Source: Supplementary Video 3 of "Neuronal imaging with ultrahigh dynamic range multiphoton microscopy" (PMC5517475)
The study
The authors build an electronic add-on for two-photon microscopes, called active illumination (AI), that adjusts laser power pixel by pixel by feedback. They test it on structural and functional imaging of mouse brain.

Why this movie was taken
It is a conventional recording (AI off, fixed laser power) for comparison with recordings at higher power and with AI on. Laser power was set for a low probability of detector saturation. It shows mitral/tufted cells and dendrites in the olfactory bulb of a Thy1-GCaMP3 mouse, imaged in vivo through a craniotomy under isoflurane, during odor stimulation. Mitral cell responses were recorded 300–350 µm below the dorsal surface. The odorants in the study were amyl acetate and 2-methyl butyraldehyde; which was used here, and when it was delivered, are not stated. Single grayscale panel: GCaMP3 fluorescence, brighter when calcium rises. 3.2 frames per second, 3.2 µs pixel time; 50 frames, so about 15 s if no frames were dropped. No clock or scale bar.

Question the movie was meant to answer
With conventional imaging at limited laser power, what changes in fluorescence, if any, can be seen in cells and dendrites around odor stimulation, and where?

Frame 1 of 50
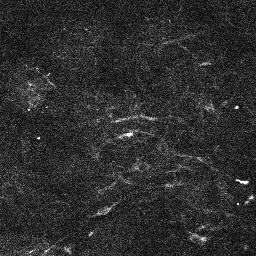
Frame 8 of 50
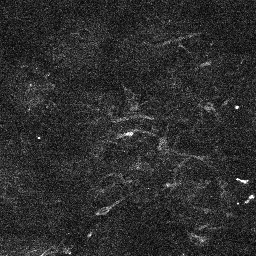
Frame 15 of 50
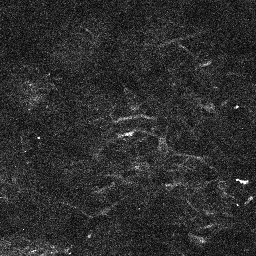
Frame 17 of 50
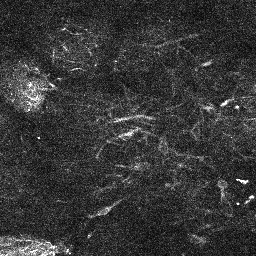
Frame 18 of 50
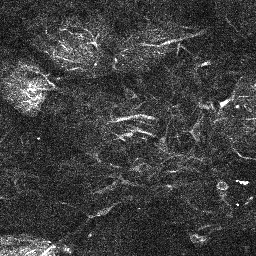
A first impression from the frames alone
A stably visible process vanishes after odor onset and does not return. Frames: this process is visible in essentially every pre-response frame, bright at frames 17-19, weak at frame 20, then absent or nearly absent from frame 22 to frame 50. Nearby structures, including the descending branch and thick dendrite, stay visible or become brighter. The summary states that the drop also occurs in the companion recordings. Inference: it could be odor-evoked suppression below resting calcium lasting over 8 s, much longer than the brief burst before it. GCaMP3 would have to report substantial resting calcium for this to show. The main alternative is a lasting local depth shift locked to the stimulus, for example from vessel dilation or altered breathing.

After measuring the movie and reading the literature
Odor dims a resting-bright process for seconds
When a mouse smells an odor, one small neuronal process in its olfactory bulb brightens for about a second, then falls to less than half of its resting signal and stays there to the end of the clip in 3 of 3 recordings, a decrease that the source paper already maps.

What cannot be tested comes first: there is no calcium-insensitive label, z-stack or blank trial, and no recording shows this process recovering within a trial. A small local depth shift is therefore not excluded.

Mitral and tufted cells can be active without odor, so a calcium indicator may have resting signal to lose. The first reader saw one short process disappear after odor onset. It is real, in 3 of 3 recordings of this field, though 'vanishes' overstates it. Here it rests at 88±7 gray levels, peaks at 129 in frame 18 and ends at 54±3 over a background of 34-36. Above background its late level is 0.32 of rest here, 0.40 in Video 4 and 0.46 in Video 5. The fall comes 3-4 frames after response onset each time and lasts to the end, about 9.7 s here.

Is it calcium or movement? Two structures that barely respond stay near rest, one of them 24 px away, and in all three recordings the process stays low while the two adjacent cells end below their peaks. The process also brightens before it dims. Against this, few features within 30 px are unchanged: 2 of 10, 2 of 17 and 2 of 19, the rest dimming or brightening, which a depth shift could also give. There is a small one-way sideways drift of 0.15-0.45 px here. I put suppression at about 80% and a depth shift at about 14%.

Two supports I had used earlier are weaker than they looked. The dimming processes fluctuated together at rest, but this is inconsistent after removing the trend, and puncta reach similar values in two recordings. An edge cell in Videos 6-8 goes quiet and later recovers in 3 of 3, but was last active 5-6 frames before the field response; it may have quietened on its own.

The source paper already has the finding. Its text reports increases and decreases, Fig. 5B plots two other cells with a brief rise then a lasting fall past the odor bar, and Fig. 5C shows this very process as a blue patch in both maps. Suppressed responses are also known elsewhere (PMC10157098, PMC8059884). What is left is a measured trace of one process and the focus checks. Seen: a lasting fluorescence drop. Untested: whether fewer spikes cause it, and whether inhibition or loss of drive is responsible. The result is ordinary, and I score it low.

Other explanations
1. Lasting local depth shift locked to the stimulus, about 14%. For: a small one-way sideways drift in this movie, dimming and brightening side by side within 30 px, the late remnant sits off the resting centroid by about 2 px (this is easily produced by neighbouring cells brightening). Against: (182,64) and (174,84) keep near-resting brightness, and neighbours decay while P1 does not. A shift of a micrometre or two is not excluded.
2. Vessel dilation or absorption over P1, about 4%. Against: background and neighbours do not dim with it. Not tested directly.
3. Contrast illusion or display scaling, under 1%: raw values fall while background stays at 34-36.
4. Bleaching, under 1%: the fall takes a few frames at response onset in 3 of 3.
5. Saturation or feedback error, under 1%: AI is off in Videos 3 and 4, where P1 also falls.

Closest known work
Nearest: PMC5517475 (source, opened): same recordings, with this process already a blue patch in Fig. 5C and the same time course in two other cells in Fig. 5B. Left as new: only the measured trace of this process in three recordings and the focus checks.
PMC10157098 (opened, passages): suppressed mitral-cell calcium responses with GCaMP6f are 'abundant' in awake and anesthetized mice; says they are readily measured with GCaMP6 'but not GCaMP3'. Differs in indicator; the source paper's GCaMP3 decreases already run against that remark.
PMC8059884 (opened, passages): suppressive and biphasic responses; calcium suppression nearly always came with a fall in glutamate signal. Measured in glomeruli.
PMC11908152 (opened, passages): suppressed mitral/tufted glomeruli in awake mice.
PMC4219419 (opened, passages): diverse slow mitral-cell time courses; no matching trace in the passages read.
PMC3610170 (opened, passages): mitral/tufted imaging in anesthetized and awake mice; no matching case in the passages read.
PMC5613225 (opened, passages): scores inhibitory as well as excitatory mitral responses.
Not available: PMC6474342 and PMC3690468, not read.

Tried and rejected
Patch-shift run failed on an option name, rerun. Ratio of fluctuation to mean did not separate silencing from defocus: 0.11 to 0.11 in Video 4, 0.13 to 0.10 in Video 5, 0.13 to 0.19 here. Resting correlation before detrending (0.69-0.85 for three decliners in Videos 4 and 5) shrank or varied after it, so it is no longer used as evidence. The edge cell of Videos 6-8 quiets before the field response, so it no longer counts as proof of odor-evoked suppression with recovery. Feature counts near P1 are muddied by brightening neighbours, which push the filtered value below zero. Patches near (210,120) with low rest-to-late correlation (0.61-0.74) contain strong responders and do not test focus.

